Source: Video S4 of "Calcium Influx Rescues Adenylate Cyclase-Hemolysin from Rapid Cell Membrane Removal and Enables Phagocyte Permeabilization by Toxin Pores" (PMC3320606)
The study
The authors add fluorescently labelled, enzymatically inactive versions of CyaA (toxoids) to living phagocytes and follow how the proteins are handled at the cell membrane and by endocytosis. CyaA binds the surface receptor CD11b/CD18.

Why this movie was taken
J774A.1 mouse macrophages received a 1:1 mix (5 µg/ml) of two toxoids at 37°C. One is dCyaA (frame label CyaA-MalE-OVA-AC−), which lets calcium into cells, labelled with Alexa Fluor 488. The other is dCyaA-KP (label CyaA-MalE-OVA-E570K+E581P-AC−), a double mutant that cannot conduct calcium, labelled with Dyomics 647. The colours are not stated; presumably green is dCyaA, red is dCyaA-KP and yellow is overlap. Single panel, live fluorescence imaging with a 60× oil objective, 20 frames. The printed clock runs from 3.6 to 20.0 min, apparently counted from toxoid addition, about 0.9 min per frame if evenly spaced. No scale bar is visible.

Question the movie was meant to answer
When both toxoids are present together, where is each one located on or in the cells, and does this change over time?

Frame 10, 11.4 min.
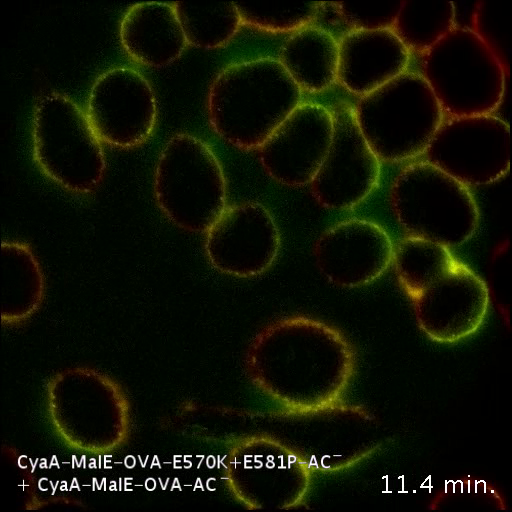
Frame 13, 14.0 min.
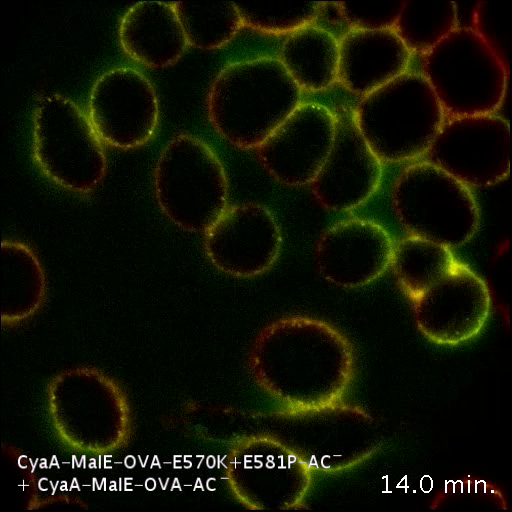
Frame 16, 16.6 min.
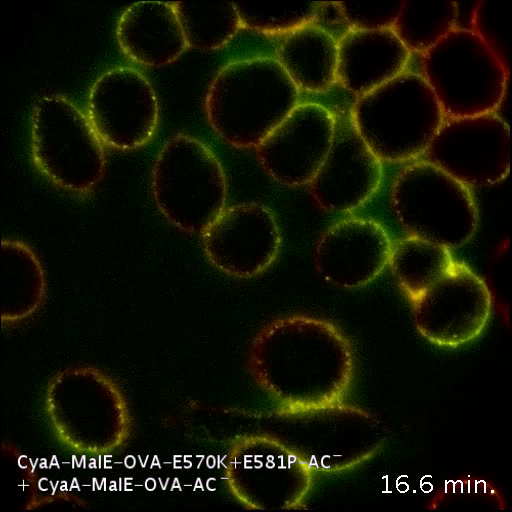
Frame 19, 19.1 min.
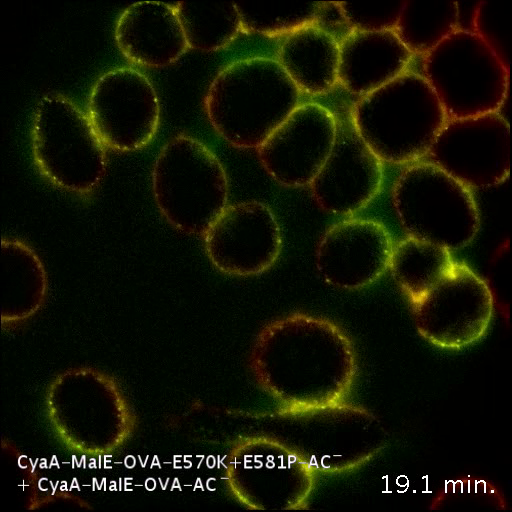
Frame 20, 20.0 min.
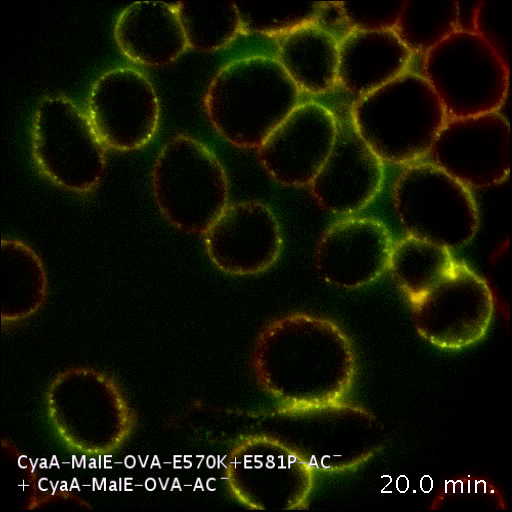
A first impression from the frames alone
Smooth toxoid coats become beaded with mostly mixed spots in many cells over a similar period, without a deep vesicle pool. Seen: outlines are fairly smooth early, beaded from about frame 10 and more clearly spotted by frames 13-19; most spots look mixed and remain at the rim, and interiors stay dark. Inference: bound complexes reach shared clusters, pits or raft patches, and the non-conducting mutant is retained with the conducting toxoid, plausibly through cell-wide calcium entry. Similar timing suggests dependence on exposure time or bound density. The sharper last frame should not count as evidence of increased clustering.

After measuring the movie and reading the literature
Two toxin variants bead at some cell edges
When a calcium-conducting toxin variant and a non-conducting mutant are added together, the smooth coat on 5 of 12 measured macrophages becomes clearly dotted at the cell edge while the interior stays almost empty, largely as the authors already describe.

Both toxoids coat the macrophages from the start. I unrolled the edges of twelve cells and counted bright beads against the local rim. They rise from 0.9 to 2.9 per cell, beginning near frame 10, but only 5 of 12 cells gain two or more and only 4 of 12 change strongly in roughness. The reader's trend is right; its breadth is overstated. Brightness and noise alone would give about 1.0 bead, and the sharper last frame was excluded. Interiors hold under one spot per cell, where the same detector finds nine late in Video S5.

Several results count against the fuller story. The mutant's presumed red channel shows no significant bead rise when measured alone, whereas green does. Colour is stored in two-pixel blocks, spots take the hue of their surroundings, and most spots already look mixed at frame 2, so 'mixed spots' is untested. Only the coarse likeness of the two colours along the rim clearly increases, matching the authors' Figure 6C. The conducting toxoid alone (S1) shows a few late dots by eye but no measurable rise. The mutant with ionomycin (S3) has a dotted rim whose bead count falls.

What is well supported is retention: the mutant alone fills cells with vesicles, but in the mix it stays with the conducting toxoid at the rim. The cause is inferred, not seen here: calcium entry probably diverts both proteins to slow uptake, collecting in patches, pits or submembrane vesicles. The tests that would separate these (surface quench, clathrin and raft markers, calcium removal) are absent from the movie. A threshold in bound amount finds no support, though with twelve cells the test is weak.

The source paper already says this. It describes dCyaA vesicles attached to or just beneath the membrane for over twenty minutes, and the mixed mutant following the same kinetics and pathway, citing this movie. Figure 6A reproduces this field with dotted rims, 6B plots few internal vesicles, 6D shows the mutant in rafts, and Figure S2 says most rim dots went uncounted. Figure 3 shows the mutant's separate route when alone. PMC2869314 had already shown raft-positive patches, a diffuse mutant, and rescue in trans. What is left is per-cell timing and uneven beading between neighbours, in one field, which focus or crowding could explain. The finding is partly right, expected, and of low novelty.

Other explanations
1. Beads are surface raft patches and not vesicles (about 35% as main bead identity, within the explanation above). For: PMC2869314 shows dCyaA-type proteins in cholera-toxin-B-positive patches. Against: the authors call them vesicles. Undecided, no marker.
2. Beads are mainly in dCyaA, with the mutant evenly spread (about 25%). For: green rise significant, red not. Against: red also rises in A, B, E; chroma storage blurs the channels, so the difference is also weak.
3. Video coding or sharpening (about 5%). For: chroma blocks, sharper frame 20. Against: equally sharp smooth frame 1; strong differences between cells in the same frames.
4. Brighter signal lifts existing texture (about 10%). For: flat loose count, rim brightness up. Against: brightness-plus-noise null gives 1.02 beads, observed 2.85.
5. Focus drift or cell shape makes some rims look beaded (about 15%). For: only some cells. Against: no measurement excludes it.
6. Aggregates from solution (about 5%). Against: none seen in empty areas.

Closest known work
Nearest: PMC3320606 (source, opened): same field, membrane-attached vesicles, rising co-localisation, KP retention. Left as new: only per-cell bead timing and the uneven beading.
PMC2869314 (opened, passages): J774A.1 at 10 min; CyaA-AC- in membrane patches with cholera toxin B, KP alone diffuse, KP moved to rafts by ionomycin or another CyaA in trans. Differs: low-dose stills, not a live mix.
PMC3044178 (opened, passages): active ACT, integrin and GM1 co-localise at 2 min, internal by 10 min, calcium-dependent; cites clustering in patches. Differs: internal pool by 10 min.
PMC3772820 (opened, passages): calcium influx and tyrosine kinases trigger ACT endocytosis; no rim-bead time course in the passages read.

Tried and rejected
Loose rim-spot counting (flat). Per-spot colour (confounded by chroma storage). Density threshold (no correlation, n=12). Quantitative repeat in S1 and S3 (failed; S1 is hazy and bright with film blockiness, S3 early frames are nearly dark so its early values are unreliable). S6 inner counts discarded: grain gives 14-20 spots per cell from frame 1; some S5 and S6 outlines are imperfect. S2 was judged by eye only.

